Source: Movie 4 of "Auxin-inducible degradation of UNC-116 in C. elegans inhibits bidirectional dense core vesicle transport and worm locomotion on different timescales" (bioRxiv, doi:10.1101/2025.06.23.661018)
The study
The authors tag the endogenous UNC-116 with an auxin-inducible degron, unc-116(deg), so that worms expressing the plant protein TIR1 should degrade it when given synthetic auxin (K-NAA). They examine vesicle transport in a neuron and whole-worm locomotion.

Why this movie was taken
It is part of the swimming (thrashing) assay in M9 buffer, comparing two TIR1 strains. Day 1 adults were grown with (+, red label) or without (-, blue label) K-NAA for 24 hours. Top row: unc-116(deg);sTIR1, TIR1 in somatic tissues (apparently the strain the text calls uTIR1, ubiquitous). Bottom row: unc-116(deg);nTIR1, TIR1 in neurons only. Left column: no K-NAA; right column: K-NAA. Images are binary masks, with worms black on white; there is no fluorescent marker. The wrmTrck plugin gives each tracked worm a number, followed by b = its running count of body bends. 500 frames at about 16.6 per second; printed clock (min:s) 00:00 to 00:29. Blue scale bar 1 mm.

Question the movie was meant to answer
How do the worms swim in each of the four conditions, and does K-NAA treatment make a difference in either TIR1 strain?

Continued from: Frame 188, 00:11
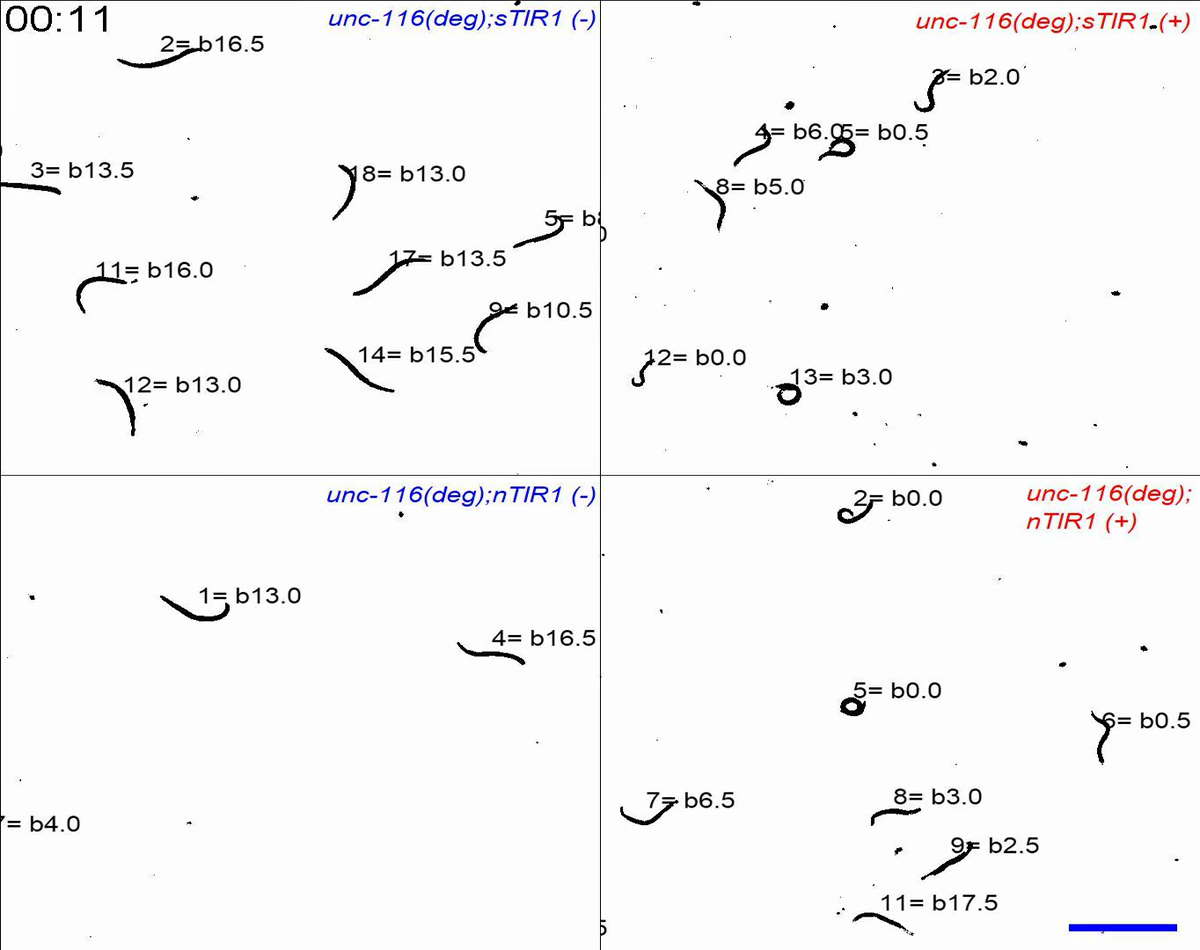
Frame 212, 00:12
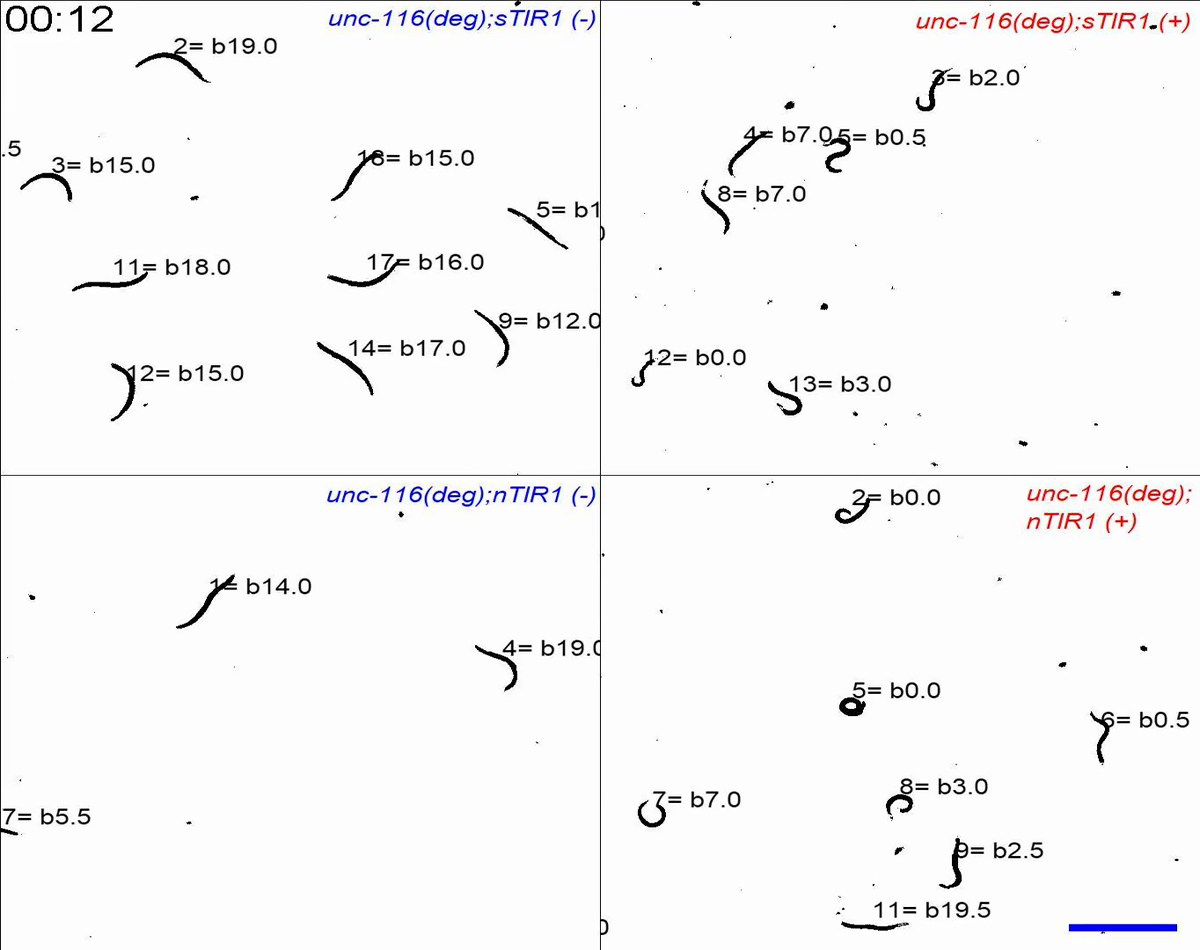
Treated worms can leave deep coils as well as enter them, so both transitions are slow, not blocked. Treated sTIR1 worm 13 takes about a second to loosen its ring into a hook, and worm 5 unwinds its loop into an S; neither adds a count. Reversal is not lost in every animal: worm 8 gains 2.0, within the control range of 1.5-2.5 for readable sTIR1 worms. Untreated sTIR1 worm 5 closes fully but springs open within about a quarter-second.

In treated nTIR1, worm 7, until now one of the better swimmers, curls almost shut over about 0.7 s, as worm 8 does over the whole interval, while worm 5 stays ringed. One animal can thus both alternate and coil, suggesting motor output that fails intermittently, perhaps because synaptic supply is marginal rather than absent. Worm 11 still gains 2.0.

Untreated nTIR1 worm 4 gains 2.5, but worm 1 only 1.0, bending repeatedly to the same side, so bias alone is not diagnostic.

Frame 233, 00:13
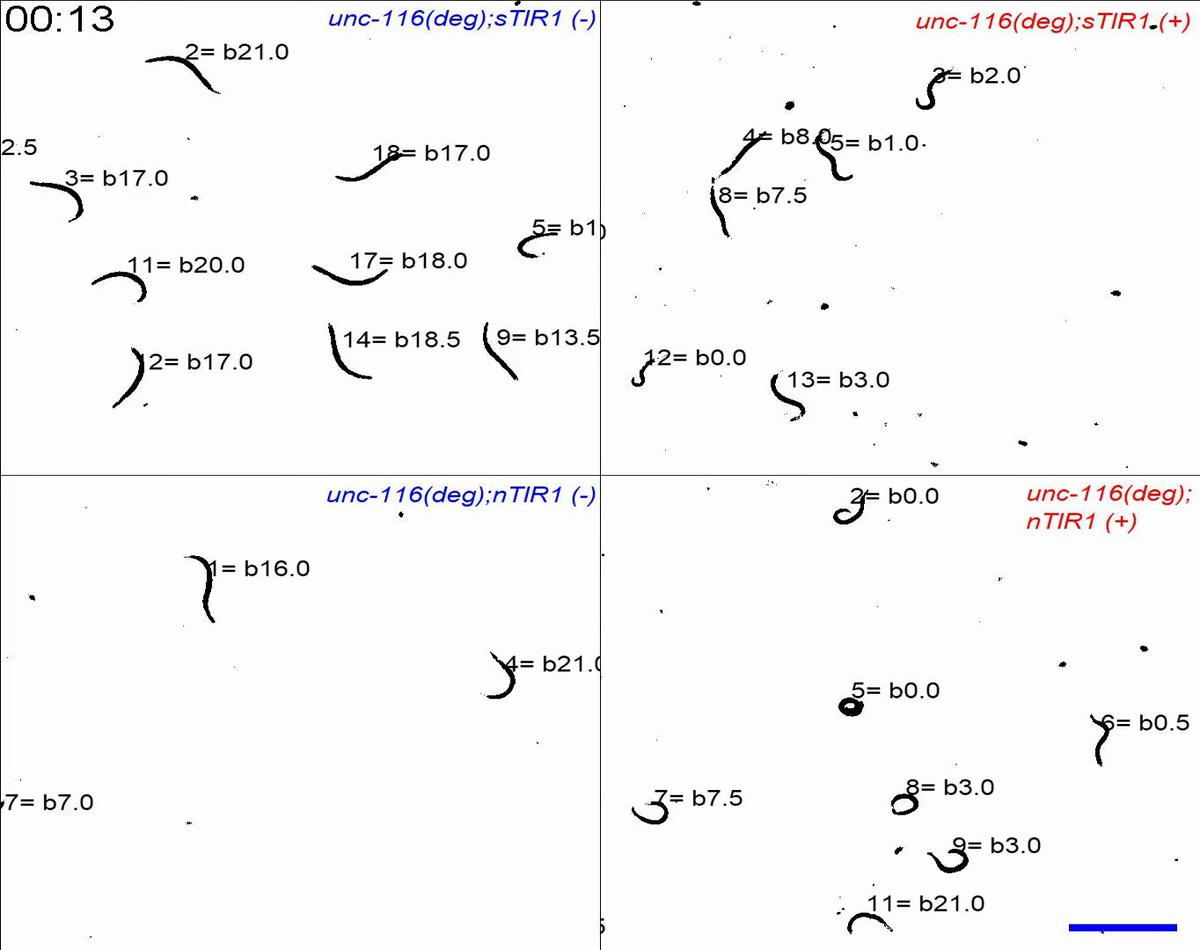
Untreated motor circuits mostly regain their rhythm after pauses, while several treated ones coil again. sTIR1 worm 12, which earlier coiled and lingered, now flips its C-bend regularly, completing a cycle about every 0.6 s. nTIR1 worm 1 gains 2.0 after two slow intervals. Most controls gain 1.5-2.0 in roughly 1.3 s, so their earlier lapses were probably behavioural pauses.

In treated nTIR1, worm 7 opens from its near-ring to a shallow wave, then curls again, adding only 0.5. Worm 9 folds from a hook into a deep loop and worm 8 closes into a ring. Worm 5 stays ringed, and worm 6 has kept one kinked posture almost unchanged for about five seconds. Worm 2 is not locked: for several seconds it has loosened its loop to a hook and tightened it again about every 1.2 s, always on the same side. A slow motor rhythm thus survives there without crossing to the other side, which a count of reversals cannot register. Synaptic supply may be marginal rather than absent. Worm 11 still gains 1.5.

Treated sTIR1 worm 8 drops back to 0.5, so its near-normal burst did not last, though its mask now touches worm 4's and may distort both counts. Worm 13 unfolds into an S without scoring.

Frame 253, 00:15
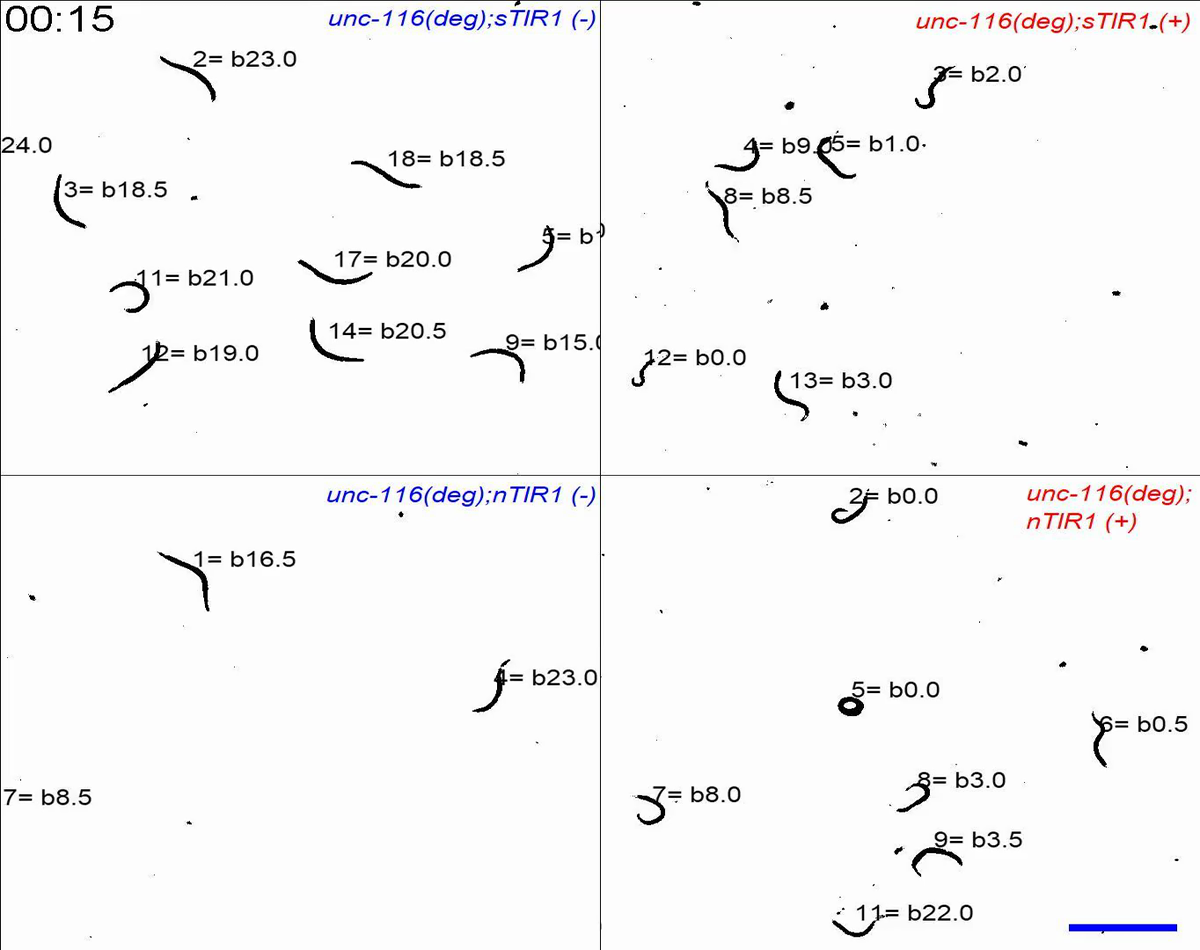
Treated nTIR1 worms can get out of coils, but release does not reliably become reversal. Worm 8 stays ringed, then opens into a hook within about a third of a second, yet keeps bending to the same side and adds no count. Worm 7 opens to a shallow hook and re-curls, gaining 0.5. Worm 9 does reverse, unfolding its loop through an S into an opposite arch, but takes about a second. Relaxing one side and recruiting the other may therefore fail separately, as unbalanced excitatory and inhibitory motor-neuron output could cause. Worm 5 stays ringed, and worm 2 again loosens its loop to an open hook without bending the other way; worm 11 gains 1.0.

Treated sTIR1 worms 4 and 8, now clearly apart, each gain 1.0, while the rest add nothing. Most sTIR1 controls gain 1.5-2.0 in about 1.2 s; worm 11 lingers in a hook and gains 1.0.

Controls also lapse: untreated nTIR1 worm 1 falls back to 0.5, mostly re-bending to one side, while worm 4 gains 2.0.

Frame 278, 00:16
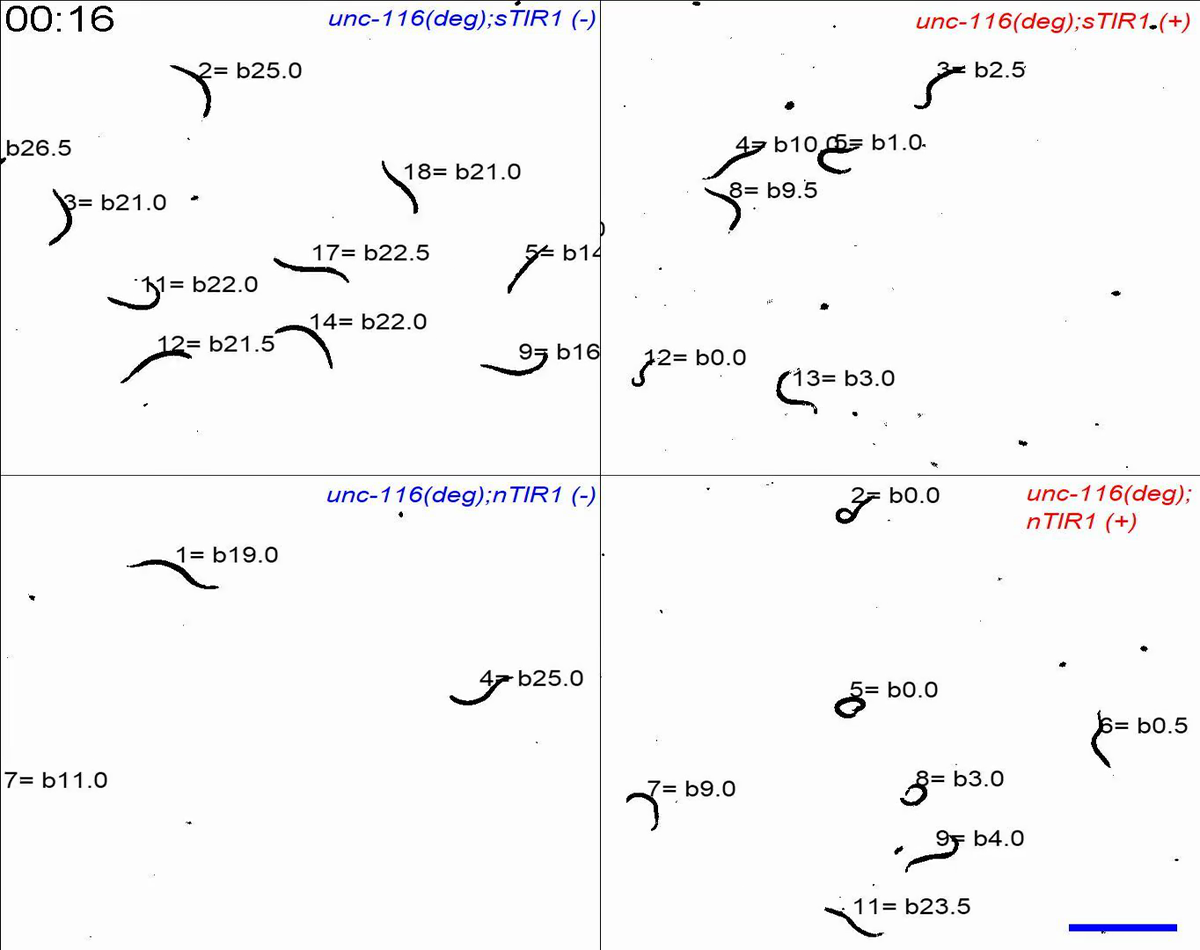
Untreated circuits can lapse and then regain their rhythm. nTIR1 worm 1, which had kept re-bending to one side, alternates again and gains 2.5 in about 1.5 s, matching most sTIR1 controls at 2.0-2.5. sTIR1 worm 9 holds a deep cup briefly, then unfolds through an S and reverses, while worm 11 straightens from its curl but re-curls, gaining only 1.0.

Treated nTIR1 worm 8 slides back from its hook into a ring and stays there without scoring. Worm 7 gains 1.0 and worm 11 gains 1.5. In treated sTIR1, worms 5 and 13 deepen shallow S postures into C-bends over most of the interval without adding a count, so their muscle still contracts but reversal does not follow. Worm 8 gains 1.0, then stops swimming and settles into a hook.

Over 16 s, readable sTIR1 totals are about 14-26 untreated and 1-10 treated, leaving out the small, motionless worm 12. Treated nTIR1 worms have 0-9, apart from worm 11 at 23.5, against 19 and 25 for untreated worms 1 and 4. These similar deficits suggest that neuronal UNC-116 loss is enough, probably by weakening motor-neuron output.

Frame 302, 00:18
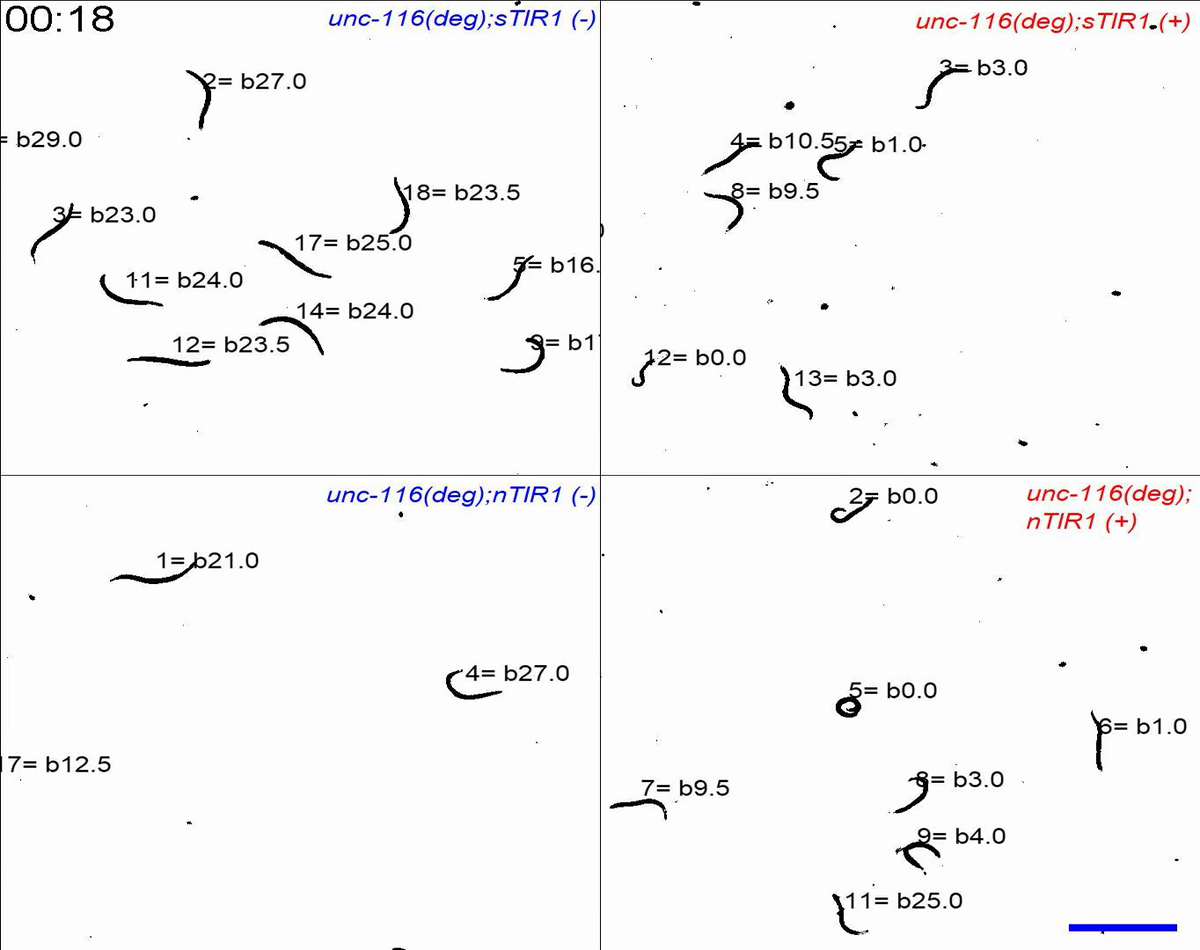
In treated worms, the motor circuit can release a coil without producing the next bend to the other side. nTIR1 worm 8 loosens its ring through a C into a hook over about 1.4 s, worm 2 again opens its loop partway, and sTIR1 worm 13 unfolds its hooked C into an S, yet none adds a count. nTIR1 worm 9 bends the other way, folding from a shallow S into a deep arch over about a second without scoring. Worm 5 stays ringed.

Most untreated worms of both strains gain 2.0-2.5, roughly 1.4-1.7 cycles per second. sTIR1 worm 11 holds a deep cup for about half a second, then flips and regains rhythm. Treated sTIR1 worms gain 0-0.5, and nTIR1 worms the same except worm 11 at 1.5.

Slow relaxation followed by weak recruitment of the opposite muscle fits poor motor-neuron output. Only two untreated nTIR1 worms are fully visible, and no K-NAA-treated worms without TIR1 are shown here. In a companion movie of the same study, however, tagged worms without TIR1 swim equally fast with and without 72 hours of K-NAA (51-53 and 53 bends in 29 s), so the auxin itself is an unlikely cause.

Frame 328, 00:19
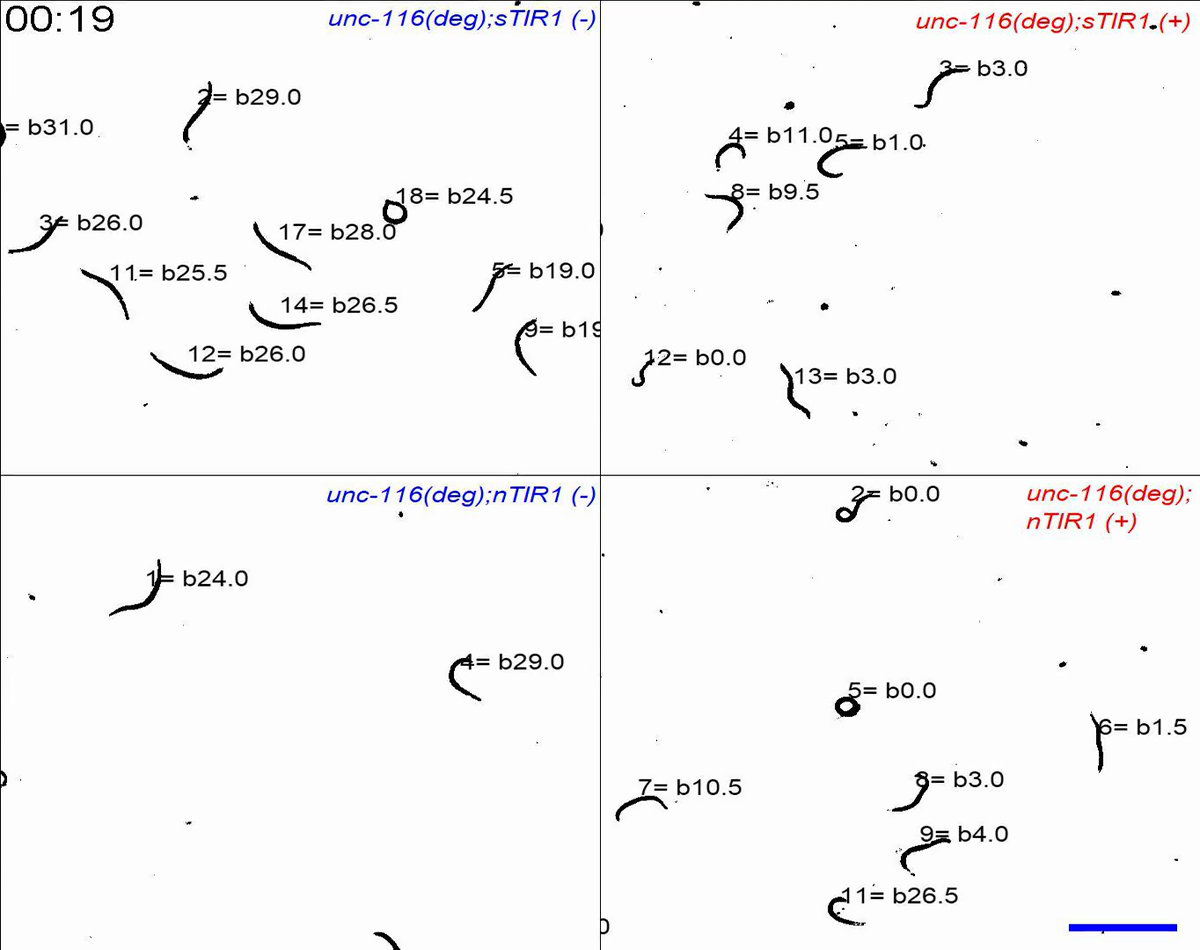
Treated sTIR1 motor circuits now stall even in their best swimmers. Worm 8, which earlier thrashed in bursts, has held one hooked posture almost unchanged since about 00:16, more than three seconds, and adds nothing. Worm 4 scores one reversal (0.5), then deepens its arch into a C and stays on that side for about a second. Holding still and failing to leave a bend may share a cause, such as motor-neuron output too weak to start the next reversal, although a behavioural pause could look the same in worm 8.

Treated nTIR1 worm 2 re-closes its loop and worm 9 unfolds its arch toward an S without scoring. Worm 6 hooks one end and straightens over about a second, adding 0.5; worms 7 and 11 gain 1.0 and 1.5.

Most untreated worms gain 2.0-3.0, with nTIR1 worm 1 reversing about every 0.3 s. sTIR1 worm 18 is the exception: it alternates, then curls into a ring and remains closed at the end, gaining only 1.0. Whether it reopens quickly, as other controls did, is not yet visible.

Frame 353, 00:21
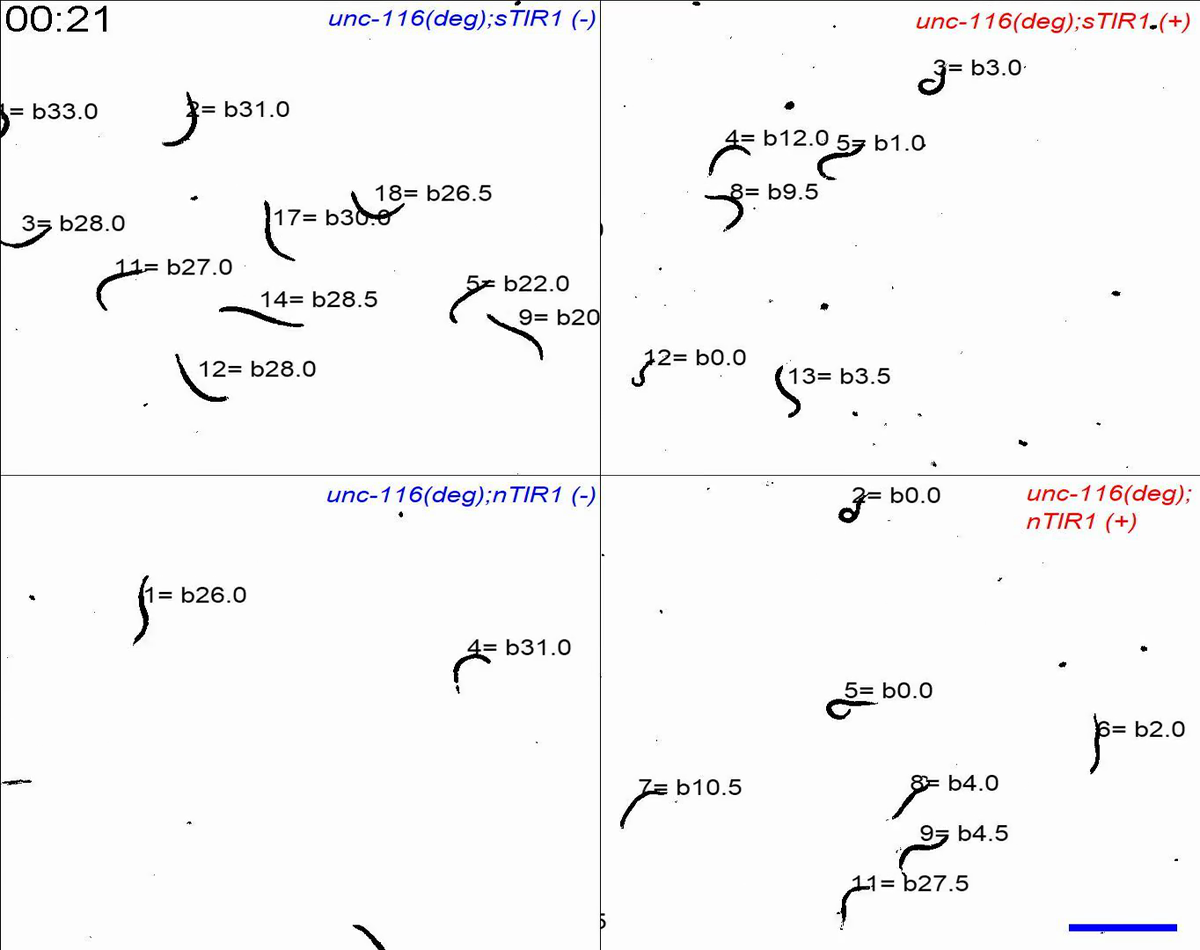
A closed ring is a brief posture for an untreated motor circuit. sTIR1 worm 18 answers the open question by springing from its ring into a hook within about a quarter-second, then alternating to gain 2.0. Both untreated nTIR1 worms and most sTIR1 controls also gain 2.0 in about 1.5 s.

Treated nTIR1 worm 5, ringed in every earlier view, finally opens, straightening one end while the other stays curled. Its muscle is therefore not permanently locked, but release is partial and no count follows. Treated sTIR1 worm 3 goes the other way, winding a shallow S into a ring over about a second, also without scoring. Prolonged one-sided drive, probably from unbalanced motor-neuron output, fits both.

Treated nTIR1 worm 8 gains 1.0 from shallow flexing, so counts do not measure bend depth. Worm 11 also gains only 1.0, below controls here. Treated sTIR1 worm 4 reverses and returns (1.0), while worm 8 stays hooked and nearly still, making a brief pause less likely.

